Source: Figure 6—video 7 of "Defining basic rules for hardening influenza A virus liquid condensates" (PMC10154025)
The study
The authors change temperature, the concentration of components, or the interactions between viral ribonucleoproteins (vRNPs) in infected cells, and test how the cytosolic viral inclusions, which contain vRNPs, respond.

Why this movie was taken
It is a fluorescence loss after photoactivation (FLAPh) experiment. Live human A549 lung cells were infected with influenza A virus PR8 and transfected with mCherry-NP and photoactivatable GFP-NP (NP, viral nucleoprotein, a proxy for vRNPs), imaged after 12 h of infection, and treated with nucleozin, a drug that binds NP and makes it oligomerise. Companion movies show vehicle (DMSO). Only the paGFP-NP channel is shown (green): it becomes bright where 405 nm light has activated it. The drawn circle is probably the activated region; the paper does not say so explicitly. One frame per second for about 2 min; clock printed, apparently h:min:s. The printed bar reads 50 µm, which seems large for a 63× objective and may be miscalibrated.

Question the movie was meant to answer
After photoactivation in a nucleozin-treated cell, how does the paGFP-NP signal in the region behave over time, and does it appear elsewhere?

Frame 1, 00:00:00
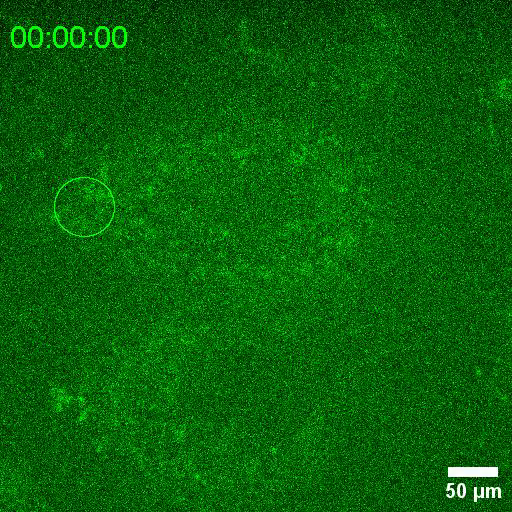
An infected lung cell is making influenza genome segments, each wrapped in nucleoprotein (NP) and carrying a polymerase: the vRNPs. From other work, vRNPs leave the nucleus and, with Rab11 vesicles near ER exit sites, gather into cytosolic condensates where the eight segments are thought to find one another before packaging. In untreated cells these inclusions behave like liquids, fusing, splitting and trading material. Nucleozin bridges neighbouring NP molecules, so it could stick vRNPs together and stiffen the inclusions.

The experiment asks whether NP can still leave. Violet light switches on paGFP-NP in one small area, probably the circle, so that only those molecules become visible. If NP exchanges freely, the signal there should fall and activated NP should turn up in inclusions elsewhere; if the drug locks it in place, the signal should stay.

At this moment the cell's paGFP-NP appears essentially unactivated: the circled cytoplasm is no brighter than its surroundings, with only faint patches there and across the field. Those patches may be weak pre-activation fluorescence from NP-rich inclusions, or autofluorescence, and the noise prevents a firm choice. The frame therefore serves as the baseline, and says nothing yet about mobility.

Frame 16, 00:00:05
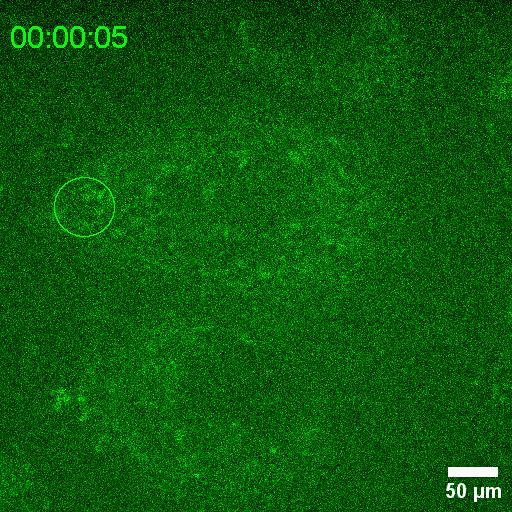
The infected cell is still in its baseline state: the circled cytoplasm has not brightened, so no photoactivation of paGFP-NP is visible yet and its mobility remains untested.

The five seconds do show that several faint patches are real structures rather than noise, because they stay in nearly the same places. In the companion mCherry-NP channel, the circle lies in the tapered end of one large NP-expressing cell, whose inclusions ring a dim oval, probably its nucleus. Most of this cell's faint patches coincide with those inclusions, so they are probably NP-rich bodies glowing weakly before activation. The cluster in the neighbouring cell has almost no mCherry-NP and is more likely autofluorescent.

Their steadiness is not yet evidence that nucleozin has stiffened the inclusions. A liquid condensate can also stay put for seconds while its molecules come and go, and only a marked subset of NP can reveal that exchange. Small changes in patch shape are no larger than the frame-to-frame flicker.

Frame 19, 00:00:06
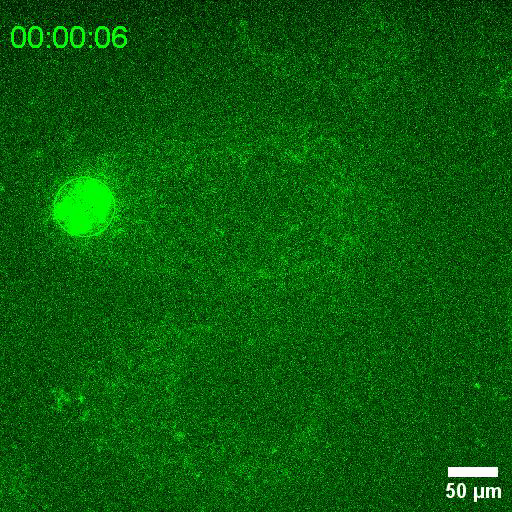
Violet light has now switched on the paGFP-NP in the circled cytoplasm: within one second it went from background level to saturating, which confirms that the circle marks the activated region. This is photochemistry acting on NP already there, since the cell could not make or import so much in a second. From other work, activation is essentially irreversible, so later loss should mean departure or bleaching.

The marked NP fills the region unevenly, in broad, partly joined masses with dimmer cytoplasm toward two sides of the circle. NP is therefore probably concentrated in large or clustered inclusions, as nucleozin-driven aggregation could produce, although saturation hides individual inclusions and any soluble pool between them.

A faint haze extends just beyond the circle, mostly toward the large cell's interior. It could be unbound NP already diffusing away, or stray activating light and glare. Inclusions farther off have not visibly brightened. This is the starting point for measuring loss, not yet evidence of retention.

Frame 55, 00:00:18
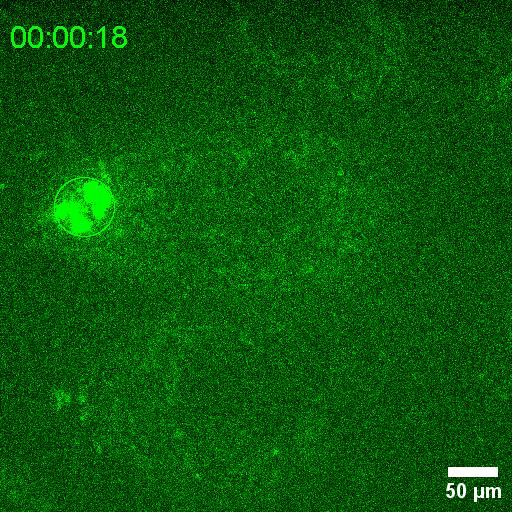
The activated NP is separating into a part that leaves or fades and a part that stays in the inclusions. Over 12 seconds the broad signal inside the region has broken up into a few compact masses, with much dimmer cytoplasm between them; they overlie inclusions seen in the companion mCherry-NP channel. Most of this clearing came in the first eight seconds, and little has changed since.

A likely explanation is that unbound NP diffused quickly into the rest of the cell, while nucleozin-bridged NP stayed behind: the masses have kept their places and have not visibly fused or moved apart. However, they are still saturated, so they could have lost NP unseen. Bleaching or uniform dimming would also shrink the saturated area from its edges.

Just outside the circle the diffuse haze has hardly faded, as expected if mobile NP is passing through the nearby cytoplasm, although glare contributes. One small patch there, next to the largest mass, now stands out. It is an mCherry-NP inclusion that was already faintly visible before activation, and its gain so far is slight. Distant inclusions show no clear gain, but diluted NP might be lost in the noise.

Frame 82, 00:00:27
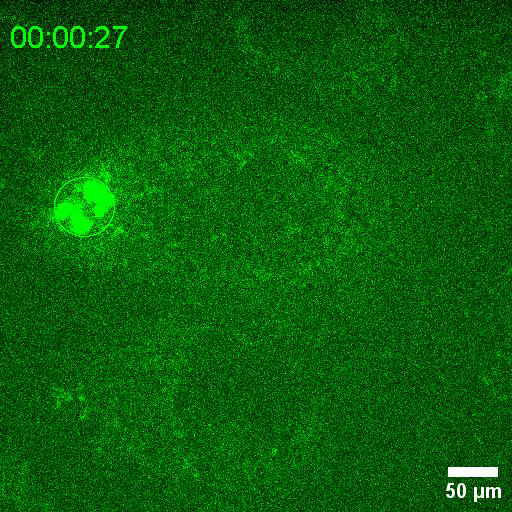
The inclusions are holding on to most of their visible NP: over these nine seconds the activated masses keep their positions and nearly their outlines, with only slight thinning at their edges and links. The rapid early clearing has given way to a near-plateau. This fits NP cross-linked by nucleozin, but because the masses are saturated, a slow loss inside them would go unseen.

The two small inclusions just outside the circle are gaining signal. The one beside the largest mass has risen gradually since about 18 s, to nearly twice its baseline contrast, while its mCherry-NP stays steady, so neither refocusing nor the initial flash explains it well; it is probably taking up activated NP. The second, on the side facing the nucleus, is now distinct, but it was faintly present at baseline and brighter within a second or two of activation, so stray activating light may have contributed there. Farther inclusions show no convincing gain, so any spread remains local.

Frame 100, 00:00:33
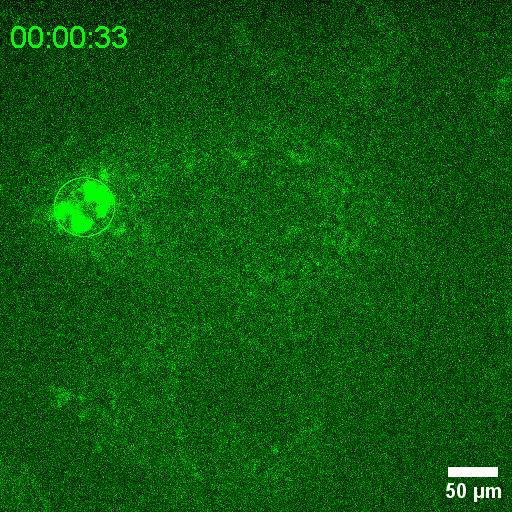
The nucleozin-treated inclusions continue to hold most of their visible NP, 27 seconds after activation, but they have lost a little over these six seconds: the activated masses stay in place while their saturated area shrinks by roughly a tenth, mostly by trimming at the edges. Slow escape of NP or bleaching would both do this.

Neighbouring masses keep their irregular outlines, without visibly rounding up or merging. Liquid droplets in contact would tend to do so, so this fits NP cross-linked into a stiffer network. It is only suggestive, because saturation joins separate inclusions into one apparent mass and hides internal exchange.

The two small inclusions just outside the circle persist but do not brighten further. Their uptake of activated NP has probably slowed, or is now balanced by loss or bleaching. Farther patches around the dim oval, probably the nucleus, flicker without a lasting gain, so widespread redistribution is still not detectable.

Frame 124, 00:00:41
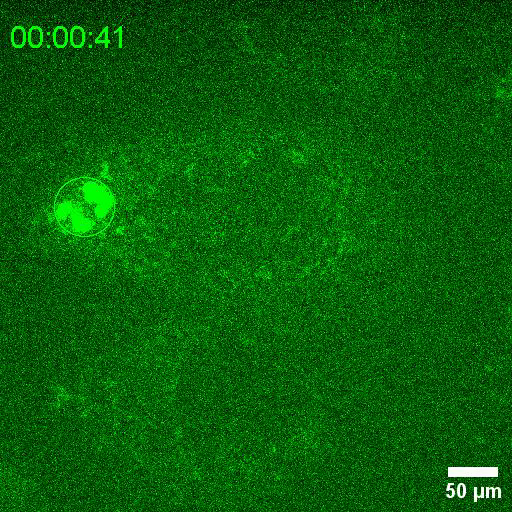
The inclusions still retain most of their visible NP 35 seconds after activation. The activated masses stay in the same places with the same irregular outlines, and neither merge nor round up. Their margins are slightly trimmed, most clearly where the mass facing away from the large cell's interior met the edge of the activated region, and the faint signal beside the masses is a little weaker. This could be a slow trickle of NP leaving, but bleaching under repeated imaging would look the same, and the change barely exceeds the flicker.

The two small patches outside the region remain, and the one nearer the larger mass now looks more separate and elongated. It shows no clear gain, so the fading of the surrounding haze probably explains this better than new NP arriving. Patches around the probable nucleus are faintly visible but not convincingly brighter, so exchange with distant inclusions remains undetected.

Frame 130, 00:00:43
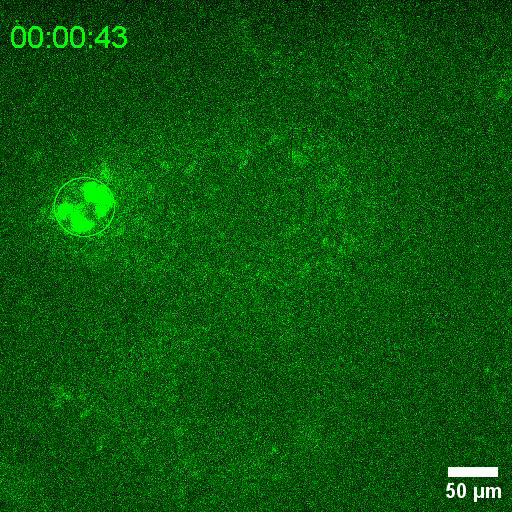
The inclusions show no real change in these two seconds: the activated masses keep their places, irregular outlines and the gaps between them, so the nucleozin-treated NP still appears largely retained 37 seconds after activation. The interval is too short to reveal slow loss, and saturation would still hide exchange within the masses.

The two small neighbouring patches look weaker and more diffuse, particularly the one toward the probable nucleus, which nearly sinks into the background. Both are mCherry-NP inclusions that persist in the companion channel, so a dip this brief is noise or a slight focus change rather than NP leaving. The patch by the larger mass is genuinely elongated in that channel, so its less distinct outline here also reflects noise, not a change of shape. A few faint patches between the activated region and the nucleus are a little easier to see, but not enough to show that NP has arrived there.

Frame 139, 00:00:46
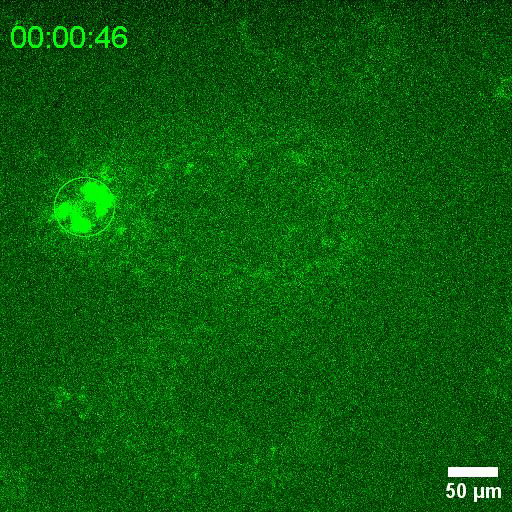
The inclusions keep their activated NP in place, with no net change over these three seconds, 40 seconds after activation. The masses stay where they were. The lower mass is slightly narrower while the cleft in the larger one partly fills in, and such opposite changes at the edges point to flicker rather than directed loss or fusion.

The small patch on the side facing the probable nucleus is compact and distinct again, so its dimming at 43 s was a passing dip, not NP leaving. Its return to the same spot supports a real, fairly stationary structure, probably a small inclusion, but it is no brighter than when it first appeared, which gives no sign of continuing uptake. The other neighbouring patch also persists.

Around the nucleus, faint patches brighten and fade without a lasting gain. Any mobile NP reaching distant inclusions therefore remains below detection, consistent with nucleozin holding most of it locally, though the comparison with DMSO is needed to attribute this to the drug.

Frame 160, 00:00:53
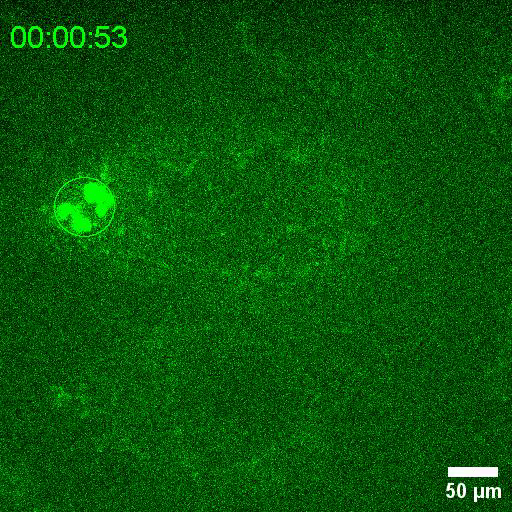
The inclusions still hold most of their visible NP 47 seconds after activation, but their margins have drawn in slightly over these seven seconds. The mass farthest from the nucleus no longer reaches the edge of the activated region, and the larger mass has a clearer notch beside its lower lobe. The masses have not moved or merged. A small loss of NP from the rims would explain this, as would bleaching or slight dimming, which shrinks a saturated area from its edges. The smoother outlines are therefore not good evidence of liquid-like rounding.

Between the activated region and the probable nucleus, a small patch has become compact within a few seconds. It coincides with an mCherry-NP inclusion and was faintly visible before activation, so the structure is not new. Its paGFP-NP contrast has risen by about half since the preceding seconds while its mCherry-NP stayed steady, which favours a small arrival of activated NP, although the abruptness leaves a slight focus change possible. Other patches around the nucleus still come and go, and the two beside the region show no gain, so any redistribution is small.

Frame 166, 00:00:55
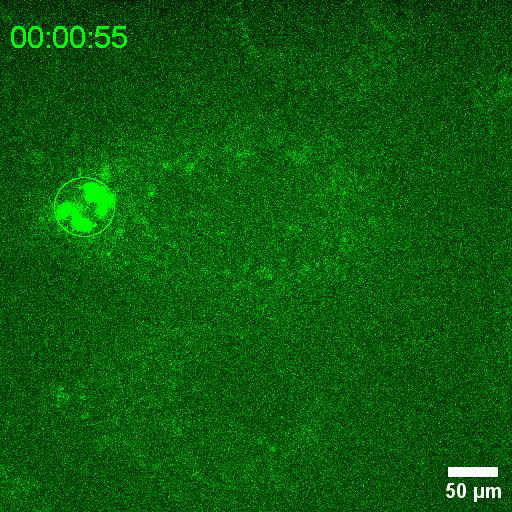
The inclusions keep their activated NP in place, with no net loss over these two seconds, 49 seconds after activation. The mass farthest from the nucleus again reaches almost to the edge of the activated region, and its link to the neighbouring mass looks fuller, so the drawing-in I described at 53 s was at least partly flicker rather than NP leaving the rims. The masses have neither moved nor fused, as expected if nucleozin has cross-linked the vRNPs, although saturation still hides exchange inside them.

The small patch between the region and the probable nucleus persists in the same spot and is compact now, which strengthens the case for a real, fairly stationary structure, perhaps an inclusion holding a little activated NP. Two patches farther along the nuclear edge also stand out, but they were faint a second earlier, so they do not yet show NP arriving at distant inclusions.

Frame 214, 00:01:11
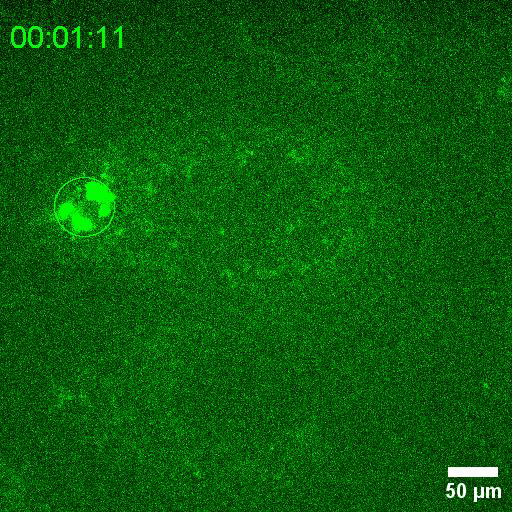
The inclusions still hold most of their visible NP 65 seconds after activation, but a slow loss of signal continues and now exceeds the flicker. Over these 16 seconds the links between masses have thinned: the lower lobe of the larger mass now looks separate, and the two masses on the opposite side are barely joined. The pieces have not moved apart, so this is not fission. Dimming has taken the thin links below saturation, revealing inclusions that were close neighbours all along; the companion mCherry-NP channel shows the lobe as its own inclusion from the start. The gradual decline could be NP slowly escaping or bleaching.

As the glare recedes, a small, dim body stands out more clearly inside the region beside the larger mass, probably a minor inclusion already there. The patches outside, including the one toward the probable nucleus, keep their places without further brightening, so NP lost from the masses is not visibly building up elsewhere during this interval.

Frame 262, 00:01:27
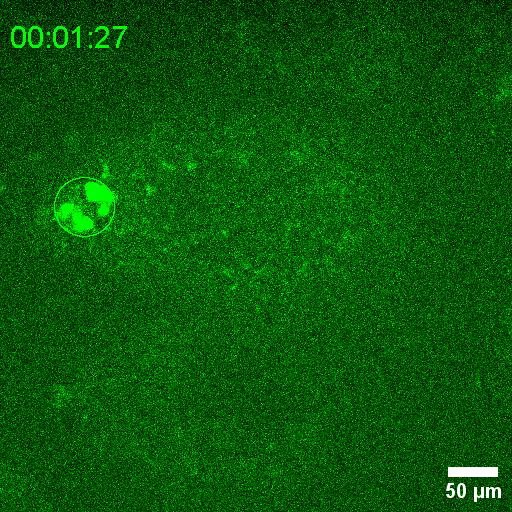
The inclusions still retain more than half of their visible NP 81 seconds after activation. The activated masses keep their places and the slow decline goes on, most clearly in the mass farthest from the nucleus, which is smaller; slow escape and bleaching would both do this. The lower lobe of the larger mass nearly touches its neighbour, but the two remain distinct inclusions, so this is not fusion.

In the cytoplasm between the region and the probable nucleus, three small patches are compact and have held their positions. All coincide with mCherry-NP inclusions. The nearest keeps the extra paGFP-NP signal it gained around 00:00:51, without rising further, while the farthest of the three may have gained a little more. Inclusions at this distance are on average modestly above their baseline although their mCherry-NP has not increased, so a trickle of activated NP reaching them is probable. The patch beside the circle facing the nucleus looks faint in this frame but has not disappeared. Redistribution remains minor, as expected if nucleozin holds most NP in place.

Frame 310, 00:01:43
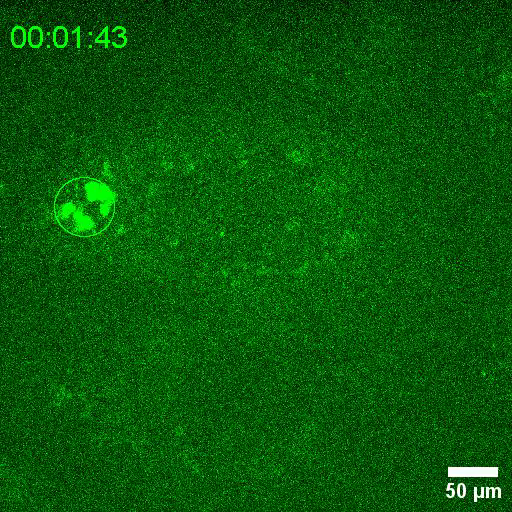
The nucleozin-treated inclusions are losing visible NP slowly but steadily: 97 seconds after activation the region's signal is a little over half of its value just after the flash, and the saturated area has shrunk by more than a tenth in these 16 seconds. The lower mass and the lobe of the larger one look slimmer, and the two masses farther from the nucleus have separated or are barely joined, as slow escape of NP or bleaching would produce. The masses keep nearly the same places and irregular outlines, and none has merged.

The three patches between the region and the probable nucleus have stayed in place. They look dim in this frame, and the nearest almost sinks into the background, but this is a momentary dip: until about a second earlier it held the gain first seen around 00:00:51. These inclusions therefore probably keep a small share of activated NP. A tiny spot within the oval persists, at the site of an mCherry-NP body, and patches along the nucleus's far edge show no clear gain. Any spread beyond the nearer inclusions remains too small to establish.

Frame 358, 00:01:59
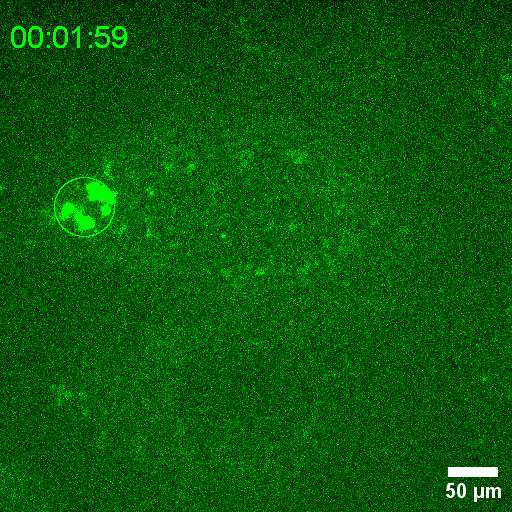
The nucleozin-treated inclusions continue their slow decline and now hold roughly half of their visible NP, 113 seconds after activation. The lobe of the larger mass has shrunk to a compact body. It is a separate inclusion in the companion mCherry-NP channel, so its thin ends and its link to the parent have probably dropped below saturation as NP escapes or bleaches; this need not be liquid rounding. The other masses keep nearly their places and irregular outlines, and none has fused.

The nearest patch between the region and the probable nucleus is visible again, and a few along the nuclear edge are clearer. They are mCherry-NP inclusions; the nearest still carries more paGFP-NP signal than before activation, while the signal at the nuclear edge is close to baseline given the noise.

Overall, an early quick clearing was followed by slow loss, with small gains in nearby inclusions and no convincing build-up at the far side of the cell. This fits NP largely held by nucleozin cross-linking with a small mobile fraction, but saturation prevents measuring the retained fraction.

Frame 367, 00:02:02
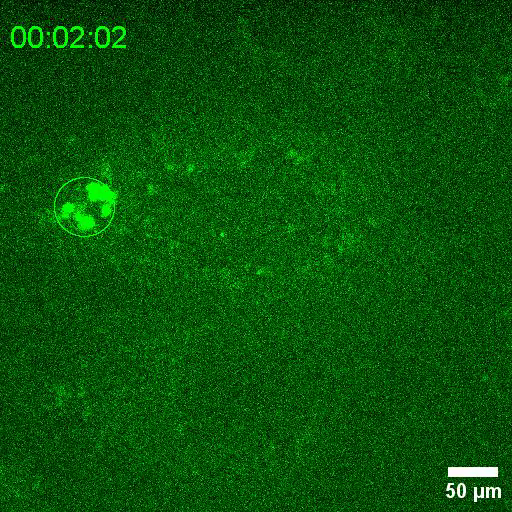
The nucleozin-treated inclusions show no clear net change over these last three seconds and hold about half of their visible NP 116 seconds after activation. The masses stay in place without fusing. The mass farthest from the nucleus is slightly smaller and its gap from the lower mass is clearer, while the lobe of the larger mass looks longer and touches its parent. These are separate inclusions in the companion mCherry-NP channel, so the contact is flicker at the saturation limit, not fusion.

Several patches along the nuclear edge, and the tiny spot within the oval, remain at the same sites. One patch between the activated region and the nucleus persists, while another just below it has faded from view. Their match with mCherry-NP inclusions shows they are real, nearly stationary structures, but their unsteady brightness over three seconds cannot show NP arriving or leaving. NP thus remains concentrated locally, as nucleozin cross-linking would predict, with only a little spread to nearby inclusions.

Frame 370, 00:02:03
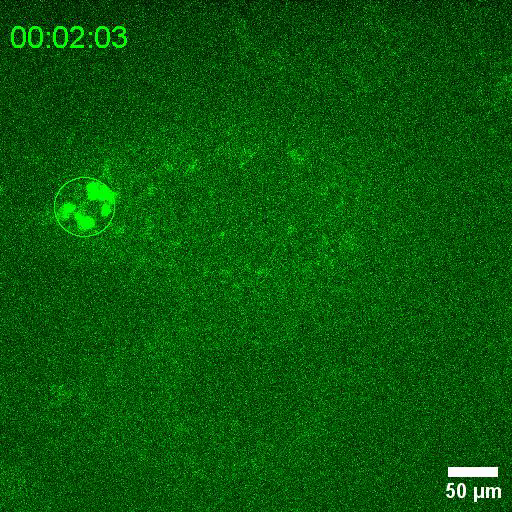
The nucleozin-treated inclusions show no net change in this last second, 117 seconds after activation: the activated masses stay in place and about half of their visible NP remains. The lobe of the larger mass is slimmer and separate again, while the mass farthest from the nucleus and the lower mass look slightly fuller and closer together. Opposite changes within a second are flicker at the saturation limit, not fission or fusion.

Outside the region, the patch toward the probable nucleus and the tiny spot within the oval are dimmer, whereas a faint patch just beside the circle, facing the nucleus, is easier to see. These fluctuations at fixed sites are too brief to show NP leaving or arriving. NP is still held largely locally, as cross-linking would predict, but escape and bleaching cannot be separated in the slow decline here, and the drug's role depends on the DMSO comparison.

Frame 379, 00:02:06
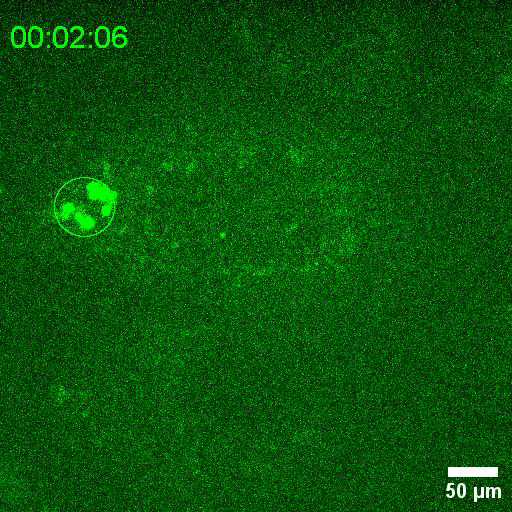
The nucleozin-treated inclusions hold about half of their visible NP 120 seconds after activation, and their saturated area is about half of what it was at 00:00:27. The masses have not fused, and over these three seconds they keep their places. The mass farthest from the nucleus and the lower mass are slightly trimmed, while the lobe of the larger mass nearly touches its parent again. These changes are within the flicker, so they show neither a new loss of NP nor fission or fusion.

The tiny spot within the oval is compact and bright in this frame. It coincides with a body in the companion mCherry-NP channel, so it is probably an NP inclusion above or below the nucleus, or a nuclear body. It was already visible before activation and has been about as bright within the last half-minute, so this flash is mostly flicker and does not show activated NP entering the nucleus. The small inclusions near the region remain modestly brighter than at baseline, which is the only likely sign of NP exchange with the rest of the cell.

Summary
An infected cell concentrates NP, a proxy for vRNPs, in cytosolic inclusions; in untreated cells these are known to be liquid-like and to exchange material (PMC6456594). Nucleozin bridges NP molecules (PMC4939526), so it should restrict their exchange. For the first seconds the paGFP-NP was essentially dark, and at 00:00:06 violet light activated it in the circled cytoplasm, at the tapered end of one large cell. By 00:00:18 much of the diffuse signal in the region had cleared, mostly within eight seconds, probably as unbound NP diffused away: haze in the adjoining cytoplasm stayed high for about half a minute, then faded. NP remained in a few irregular masses, which match inclusions in the companion mCherry-NP channel.

From 00:00:27 to 00:02:06 those masses persisted but lost signal steadily, and their saturated area fell by about half. NP escape, bleaching or both could cause this. The links between masses thinned away by about 00:01:20, revealing separate neighbouring inclusions; none fused. The masses shifted slightly toward the probable nucleus. Two inclusions just outside the region brightened to about one and a half to two times their baseline contrast within half a minute, and those somewhat farther rose a little later on. On the far side of the cell there was no convincing gain.

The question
The activated signal falls quickly at first, then slowly, with about half of its initial displayed value left in the region after two minutes; saturation means the true fall was probably greater. It appears elsewhere only weakly: in nearby cytoplasm, in the adjoining inclusions and slightly at intermediate distance. Stray activation and small focus changes may contribute. In the companion DMSO cell the region keeps only about a tenth of its initial displayed signal over the same time, which fits nucleozin holding NP in place. The movie answers the question partly: frames at 00:00:06, 00:00:18, 00:00:27 and 00:02:06 show clearing, retention and slow loss. Saturation hides the true retained fraction, bleaching is uncorrected, and this is one cell against one cell with different display scaling.

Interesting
1. Neighbouring inclusions seem to gain activated NP in order of distance: the nearest within about 20 seconds, intermediate ones from about 00:00:35 onward, far ones not clearly, while their mCherry-NP does not increase. A small mobile fraction may pass between hardened inclusions. I am moderately sure of the nearest gain, less sure of the rest. Repeat without saturation in several cells, with an unactivated control for stray light and focus.

2. The masses farther from the nucleus, and the small lobe, shrink proportionally more than the largest one. Inclusions may differ in cross-linking or exchange, but dimmer or thinner ones would also fall below saturation sooner. Low confidence. Activate single inclusions without saturation and normalise to mCherry-NP.

3. The masses shift toward the probable nucleus by about a twentieth of the circle's diameter between 00:00:27 and 00:02:06. Inclusions just outside the region drift the same way by less, and the neighbouring cell's cluster also drifts, in another direction, so cell or stage movement may explain it. I am fairly sure of the shift, not its cause. Track all inclusions with an ER marker, with and without nocodazole.

